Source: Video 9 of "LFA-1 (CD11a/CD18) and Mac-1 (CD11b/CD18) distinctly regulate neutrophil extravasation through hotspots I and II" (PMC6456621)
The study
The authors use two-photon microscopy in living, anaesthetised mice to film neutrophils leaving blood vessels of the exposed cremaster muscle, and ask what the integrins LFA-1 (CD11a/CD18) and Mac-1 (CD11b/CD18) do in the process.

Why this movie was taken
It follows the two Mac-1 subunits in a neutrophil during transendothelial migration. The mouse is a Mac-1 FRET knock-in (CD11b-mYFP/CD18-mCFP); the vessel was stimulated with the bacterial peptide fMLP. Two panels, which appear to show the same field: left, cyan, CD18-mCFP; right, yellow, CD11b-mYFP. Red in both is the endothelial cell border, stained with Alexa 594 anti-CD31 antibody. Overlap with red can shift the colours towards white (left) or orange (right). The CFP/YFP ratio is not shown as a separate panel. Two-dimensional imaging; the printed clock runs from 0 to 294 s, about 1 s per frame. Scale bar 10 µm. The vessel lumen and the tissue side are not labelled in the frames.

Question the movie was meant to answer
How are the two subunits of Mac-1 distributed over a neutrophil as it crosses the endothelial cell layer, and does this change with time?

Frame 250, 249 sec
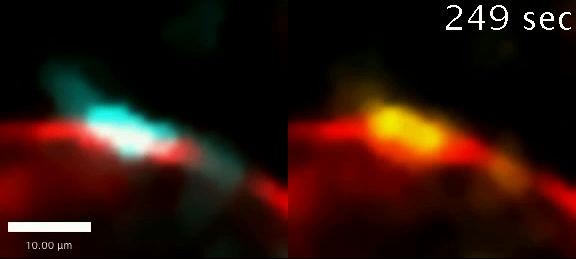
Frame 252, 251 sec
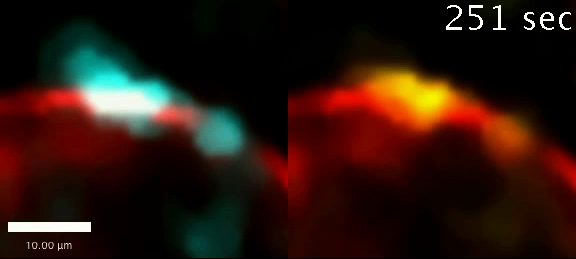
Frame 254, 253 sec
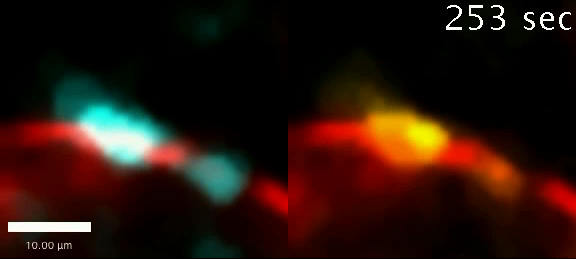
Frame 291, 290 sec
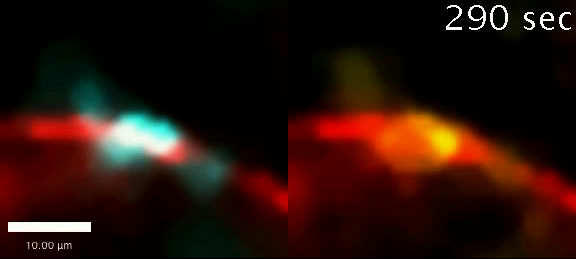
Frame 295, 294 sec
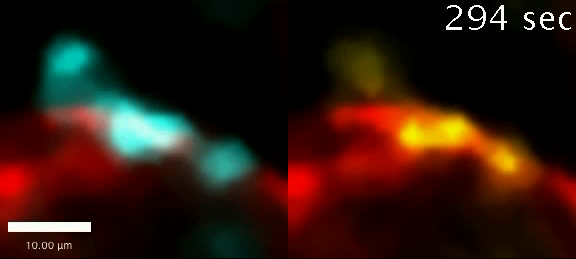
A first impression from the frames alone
Mac-1 stays concentrated at the wall-held end while the cell stretches into the tissue. Seen: the CD18 outline lengthens from about 10-11 µm around 206-210 s to roughly 18-19 µm from lobe tip to neighbour-facing end at 285-294 s, if lobe and body are one cell. The brightest CD11b moves toward the neighbour-facing end and mostly stays there, while the lobe at the opposite end carries only dim CD11b. Established: extravasating neutrophils can elongate with their rear held at the vessel wall, and CD11b can gather at the rear. Inference: Mac-1 may form the last anchor, holding the rear until actomyosin pulls it free. Thicker or folded membrane at the rear could give the same brightness.

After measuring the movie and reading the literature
Mac-1 looks brighter in the wall-held part
In one white blood cell leaving a vessel, the adhesion protein Mac-1 is brighter in the part still in the wall than in the lobe outside, as the paper already plots, but no test here shows that it holds the rear.

A neutrophil in a vessel wall extends a lobe into the tissue at the end of this movie. The first reader noted that it stretches while Mac-1 stays at the wall-held end, and suggested a last anchor. The tests that idea needs cannot be run here: the movie ends before the rear lets go, there is no neutral membrane label, no depth series and no blockade.

What is seen, in one cell, is a gradient. In the last 33 frames CD11b is brighter in the body than in the lobe every time, by a median 3.6-fold; CD18 is also brighter every time, by 2.3-fold. When pixels of equal CD18 are compared, the body has 1.45 times the CD11b of the lobe, in 27 of 33 frames. The stretch is visible at a low threshold, 14.8 to 21.5 µm, and disappears at a high one, because the lobe is dim. A faint bridge suggests one cell.

Several measurements speak against a strong reading. The equal-CD18 comparison also exceeds 1 in the LFA-1 cell of Video 8 (1.07-1.24) and in the neighbour at the wall (1.52), so the excess is not particular to Mac-1 or to this rear. CD18, shared by both integrins, falls in this lobe but mostly not in the Video 8 lobe, as a thinner or out-of-focus lobe would do. The brightest CD11b had already been at the neighbour-facing end at 100-120 s, went back, and returned. In the other Mac-1 movie the vessel-facing end of elongated cells is brighter in only 2 of 7 frames.

The paper already contains the gradient. Fig 4b shows this cell, apparently at the last frame, Fig 4e plots high CD11b inside the endothelium and low outside, and the Discussion says that Mac-1 is much lower in the leading edge and may serve adhesion to the endothelial layer. For the elongation step the authors find LFA-1, not Mac-1, in the active state at the rear. Figs S1 and S2 do not show crossing cells. The nearest independent paper opened, PMC10431918, places CD11b at the uropod in vitro.

On timing, the figure's 02:06 panel looks like frame 295, printed as 294 s, so speeds read from this clock may be about 2.3 times too slow (inference).

Verdict: a visible gradient that the paper reports, with a modest CD11b-over-CD18 excess in one cell. Whether it is Mac-1 density or optics is about even, and the anchor is conjecture.

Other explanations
1. Thickness or focal plane as main cause: CD18 falls in 33 of 33 frames, and luminal cells at equal CD18 have only 1.15 times the lobe's CD11b. Against: residual 1.45, still 1.39 without CD31-bright pixels. About 45%. 2. Lobe is another neutrophil: bridge and gradual growth argue against it, and the authors draw one cell; a single plane cannot exclude it. About 10%, overlapping the others. 3. Mac-1 as last anchor: no detachment seen; the Video 11 vessel-facing end is brighter in only 2 of 7 frames; the paper reports LFA-1, not Mac-1, highly active at the trailing edge. About 5%. 4. FRET difference altering CFP and YFP: the paper's ratio panel is higher in the lobe, which restates the same data. Fig S1B labels the basal state as high CFP/YFP, opposite to what energy transfer would give, so the direction of the ratio is not used here. Cannot be separated. 5. CD31 bleed-through: small late and survives exclusion; under 10%.

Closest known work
PMC6456621 (source, opened): same cell, gradient and adhesion reading. Left over: only the anchor wording and the timing of the CD11b peak. PMC10431918 (opened, passages): CD11b relocates to the uropod of migrating neutrophils in vitro, and the uropod of extravasating cells stays trapped at the vessel until integrins close; differs in method and credits release to CD31. PMC13694715 (opened, passages): cites Hyun 2012 for integrin-held elongated uropods, LFA-1 and VLA-3. Hyun 2012 itself was not found or opened.

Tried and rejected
Whole-cell centroids barely separate. A plain YFP/CFP map depends on brightness and on clipped CFP. One single length is threshold-dependent. My earlier use of Video 8 as a clean contrast was too strong: its matched ratio is also above 1, its last window turns above 1 in raw brightness, and its CD18 behaves like its CD11a. My earlier 1.39 from frames 236-295 included frames where the lobe box still held bright body; it was split into two windows.

